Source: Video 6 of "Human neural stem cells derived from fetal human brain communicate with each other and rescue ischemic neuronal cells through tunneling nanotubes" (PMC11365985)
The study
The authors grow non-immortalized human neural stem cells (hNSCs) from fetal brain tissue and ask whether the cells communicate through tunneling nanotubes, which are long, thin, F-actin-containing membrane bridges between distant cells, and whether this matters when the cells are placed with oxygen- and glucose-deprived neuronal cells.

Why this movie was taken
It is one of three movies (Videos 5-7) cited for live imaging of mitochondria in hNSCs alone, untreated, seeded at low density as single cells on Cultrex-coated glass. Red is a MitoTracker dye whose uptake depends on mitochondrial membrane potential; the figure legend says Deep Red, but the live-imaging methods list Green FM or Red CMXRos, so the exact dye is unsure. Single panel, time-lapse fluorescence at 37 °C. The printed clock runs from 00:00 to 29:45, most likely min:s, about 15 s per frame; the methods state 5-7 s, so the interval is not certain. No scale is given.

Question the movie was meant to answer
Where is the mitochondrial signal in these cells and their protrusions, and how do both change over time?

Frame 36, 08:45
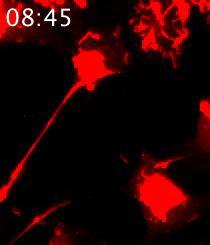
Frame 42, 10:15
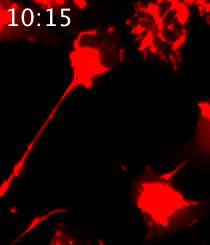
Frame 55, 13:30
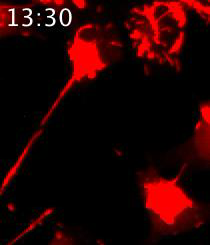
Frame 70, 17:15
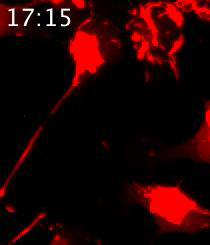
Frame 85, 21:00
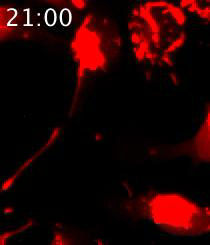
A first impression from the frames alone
The mitochondrion called the right-hand cell's export appears near the end of the lower cell's thread, so its origin is open. Seen: at 14:15-15:15 the lower cell's upper spike thins, and at 15:15 a very faint line seems to continue from it toward the right-hand cell's edge. At about the same time a small labelled body becomes visible in that cell's lamella near where the line points. At 16:00 the spike still has a bead at its tip, and it then shrinks to a stub. The notes assign the body to the right-hand cell, but no frame in the sheets shows it leaving that soma. Inference: it could have crossed from the lower cell. The simpler reading is local export, since bright spots are already present in the right-hand cell at 12:45-13:30. This is a second possible transfer event, separate from the thread to the upper cell.

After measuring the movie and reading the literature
Mitochondrion most likely came from its own cell
In the one event examined, a glowing speck (a mitochondrion) that might have been passed between two stem cells appears at the edge of the cell it sits in before moving outward, while the neighbour's thread mostly pulls its own mitochondria back.

The test that would settle this, giving the two cells different colours, cannot be run: all cells carry one dye. What follows rests on position and timing, for one body in one cell pair. Videos 5 and 7 show the same cells, so there is no independent repeat.

The question was whether a labelled mitochondrion in the right-hand cell's flat extension came from that cell or crossed from the lower cell, whose mitochondria-filled spike points there. Much of what the first reader saw is real. The spike thins and shrinks to a stub. The faint line beyond it is a true thread, which phase imaging shows joining the right-hand cell's lower corner. A bridge exists, so the suspicion was reasonable.

The statement that no frame shows the body leaving the right-hand soma does not hold in the full frame series. A spot sits on the upper-left soma edge at frames 58-59 and is free of it at frame 60. That edge position was empty in 23 of 23 earlier frames. The body then moves left, with one out-and-back step at frame 61, and parks by frame 68. Video 7 agrees. The spike's continuous tip moves back toward the lower cell meanwhile, and its largest loss comes after the body is at the soma edge and is over twice the body's brightness.

Several measurements weaken this. Spots are common higher on the same edge (17 of 23 earlier frames), so the apparent track at frames 54-57 may be another organelle. Spots on the edge after the spike has gone are so frequent (31 of 34 frames) that they are no control. Faint spots lie on the thread near its attachment at frames 60-64 in both movies, close to background and after the body is out; some label may therefore reach the junction. Frame 61 lies off the smooth path, so a second body is possible. Frames are about 15 s apart and widefield gives no depth.

I conclude, at about 85%, that the right-hand cell moved one of its own mitochondria into its own extension. The soma-edge spot and outward path are seen; that they are one organelle is inferred; the mechanism is untested. Transfer stands near 6%.

Fig. 4B of the paper prints this field but marks only another body; this one is visible and unmarked. The nearest opened paper, PMC7753203, shows mitochondria trafficking into the leading edge of fibroblasts, so nothing general is new. The use is a caution: in single-dye cultures, a mitochondrion near a nanotube's end is not by itself evidence of transfer.

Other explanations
1. Transfer from the lower cell through the thread, about 6%. For: a real thread; the spike loses 2733 units between f58 and f59; faint spots near the attachment at f60-64 in both movies. Against: the body is already on the soma edge at f58 (flux 985) before that loss; the loss is over twice the body's flux (about 1150) and goes with a 5 px tip retreat; the faint attachment spots come at f60-64, after the body is out.
2. Two bodies, the f61 one being different and perhaps from the thread, about 7%. For: f61 sits off the track, 19 px from the attachment, and weak thread spots exist at f60-62. Against: one bright body per frame at f60-64, with similar flux at f60-62 (1024, 1312, 1348), which fits one body going out and back.
3. Compression artefact, about 2%. Blocks are visible, but separately encoded Video 7 shows the same; the two files may share source images.

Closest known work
Nearest, opened: PMC7753203, mitochondria actively traffic into the leading edge of Miro1+/+ fibroblasts, shown by kymograph. Same: a cell's own mitochondria moving outward into a protrusion. Differs: fibroblasts, no neighbouring nanotube. What is left as new: nothing general, only this one instance in a human neural stem cell.
PMC11365985 (source, opened): same field, but follows a different body on a different thread.
PMC10195781 (opened): live mitochondria in TNTs and transfer between microglia and neuronal cells; what the rival would look like, with co-culture support that this movie lacks.
PMC10854889 (opened for a word search only, no match; abstract): transfer from neural stem cells to astrocytes.
PMC5793800 (abstract only): Miro-dependent mitochondrial transport.

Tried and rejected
Kymographs along spike, attachment and lamella gave no clear track across the attachment, while the same plots show spike and body. 
Spike/body signal balance: loss and gain do not match. 
Edge spots after spike loss as a control: rejected, too common (31 of 34 frames). 
The soma-edge track at f54-57 as firm evidence: downgraded after the base-rate test. 
Faint thread spots at f60-64 as a crossing organelle: near background and no track into the lamella, but not excluded. 
Capture of the body by the lower cell's other, broken thread: it sits 3-10 px from it, then moves on to (124,146) by f120 (the thread finder locks near x=147 in f66-77 and fails after f96). 
Frame order or splicing: change is smooth across f52-70.

